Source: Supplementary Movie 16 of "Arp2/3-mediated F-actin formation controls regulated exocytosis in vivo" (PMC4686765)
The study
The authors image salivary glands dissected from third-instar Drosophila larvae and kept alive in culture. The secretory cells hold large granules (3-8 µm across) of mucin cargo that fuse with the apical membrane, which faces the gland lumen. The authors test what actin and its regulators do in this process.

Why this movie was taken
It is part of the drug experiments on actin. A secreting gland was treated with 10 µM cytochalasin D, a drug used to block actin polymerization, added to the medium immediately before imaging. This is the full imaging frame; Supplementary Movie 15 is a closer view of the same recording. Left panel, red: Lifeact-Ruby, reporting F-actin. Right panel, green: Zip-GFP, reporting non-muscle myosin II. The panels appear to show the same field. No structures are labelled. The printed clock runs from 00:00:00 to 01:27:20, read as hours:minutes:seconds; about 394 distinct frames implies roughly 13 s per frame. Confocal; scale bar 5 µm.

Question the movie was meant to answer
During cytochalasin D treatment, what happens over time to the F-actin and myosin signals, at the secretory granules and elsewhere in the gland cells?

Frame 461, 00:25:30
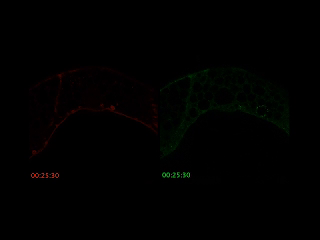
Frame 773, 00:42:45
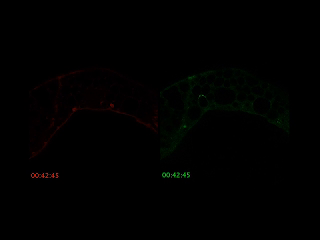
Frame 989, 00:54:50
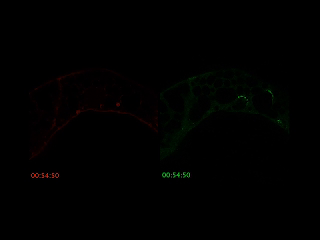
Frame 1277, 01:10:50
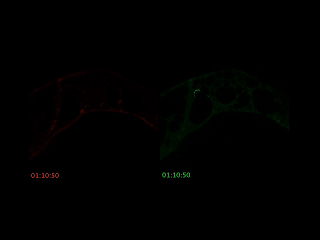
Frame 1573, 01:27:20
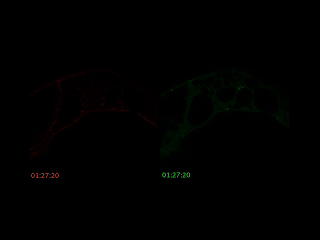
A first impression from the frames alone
A widening opening in the apical F-actin line under the swollen granule, with no cytoplasmic strip left. Seen: the apical Lifeact line thins, breaks from about 62 min and the gap widens to about 6 µm by the end; the Zip-GFP strip between granule and lumen is missing there too, and myosin gathers nearby at 73-75 and 79-81 min without narrowing it. Known: untreated pores reach about 1.6 µm and then constrict with myosin II activity. Inference: the granule is probably being absorbed into the apical surface through a runaway pore, so the actomyosin coat would limit pore size as well as squeeze cargo.

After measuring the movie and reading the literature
One swollen granule opens a widening actin-free gap
In one fly salivary gland treated with an actin drug, the actin line facing the lumen breaks under one of three swollen granules and the break widens to about 5.5 µm in 25 minutes; the granule may have become a wide pocket open to the lumen, but no membrane marker tests this.

Three things are missing, and they bound every conclusion. This gland has no membrane, cargo or dextran marker, the movie is a single optical plane, and no untreated movie with these markers runs long enough. Whether the membrane is open, and whether the drug opened it, are therefore untested.

The event is real but single. Three large vacuoles lie near the apical side of this gland. Under one of them, beyond the apical bend, the cytoplasm marked by Zip-GFP thins from about 40 min and is locally below resolution some 10-15 min before the actin changes. At about 62 min the weakening Lifeact line breaks, and the break widens at 0.2 µm/min to 5.5 µm; thresholds from 20% to 50% give 4.5 to 6.0 µm. The left vacuole reaches the same 16 µm width and keeps both its cytoplasmic strip and its actin line, as does the middle one. So 1 of 3 opens, and neither the drug nor swelling is enough alone. Lateral membrane brightness is steady, which argues against bleaching or general defocus.

The normal pore in this gland reaches about 1.6 µm, then constricts. The likeliest reading is that the septum has opened into a wide, lasting mouth. The main support is indirect. In a second cytochalasin-treated gland, imaged by its cargo, one pocket is continuous with the lumen through a waist of roughly 13 µm growing to 25 µm, visible without comment in Supplementary Fig. 5c. Other swollen granules there stay closed.

Several results go against the first reading. The vacuole grows while the gap opens, so absorption into the surface is not seen. Flanking actin on both sides drifts the same way by just under 2 µm, so the gap widens by loss at its rims. That also suits actin clearing over an intact membrane, or a hole sliding into the plane. Myosin brightens nearby at 64, 73-75 and 79-82 min without narrowing the gap and without relation to its speed. Strong Arp2/3 inhibition arrests pores narrow, and latrunculin in pancreas was suggested to close them, so a simple rule that the actin coat restrains the pore is not established.

The source paper reports swelling, compound fusion and failed integration, and in untreated cells an opening actin hole, but not this late gap in what I read. The nearest paper, PMC10501449, already shows pores that fail to stabilise and collapse. What remains new is one large, slow opening without collapse. Luminal dextran with a membrane marker in z-stacks would settle it.

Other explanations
1. Intact membrane stripped of F-actin where the vacuole presses on it (about 25%). For: actin clearing at fusion sites is known; the flanks do not part, so line is lost at the rims. Against: only the Movie 12 pocket, in another gland. Not excluded.
2. A pre-existing hole or edge slides into the optical section, or the apical surface tilts (about 17%). For: tissue slides about 1.8 µm; the gap sits at the apical bend; no z-stack. Against: both lips stay sharp, lateral membrane steady, and the gap is empty rather than blurred.
3. Rupture from drug or light damage (about 3%). Against: cytoplasmic Zip-GFP stays confined beside the gap and myosin bouts continue.
4. Bleaching, codec or threshold artefact (<1%): local, gradual, both channels, robust to threshold.

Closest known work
PMC10501449 (opened in passages; nearest): same gland. Pores expand to 1.6 µm in 68 s and constrict; ROCK inhibition leaves them at about 1.4 µm; high-dose CK666 arrests them at 0.5 µm; with partial Arp2/3 loss or MIM/SNX1 knockdown the pore fails to stabilise and the vesicle collapses into the surface. The idea of an unrestrained pore is therefore known. Left as new: size (5.5 µm), duration (25 min) and continued growth of the vacuole instead of collapse, n=1. A search of that text for latrunculin and cytochalasin returned nothing relevant.
PMC4686765 (opened; source): same drug, swelling, compound fusion, actin clearing in untreated cells; no late gap reported.
PMC3388092 (opened in passages): latrunculin blocks the coat in pancreatic acini, with multiple fusions; suggests pore closure, the opposite direction.
PMC7348895 (opened in passages): review; whether actomyosin stabilises or modulates the pore is unsettled.
PMC10038153 (opened in passages): clearing of apical F-actin and Swip-1 at fusion; no giant pore.

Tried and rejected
Automatic vacuole area leaked into lumen and neighbours, replaced by chord widths; leaking chords ignored. Myosin bouts against gap rate: no relation, but gap steps are near 1 px, so a small effect could be missed. Flanks pulling apart: rejected by feature tracking. First panel offset of 160 px was wrong, corrected to 131 px. Generalising to swollen granules as a class: rejected, 2 of 3 lack the gap. A blanket statement that all cytoplasm is gone from 46 min: narrowed, since one column still shows a weak strip at 60 min.

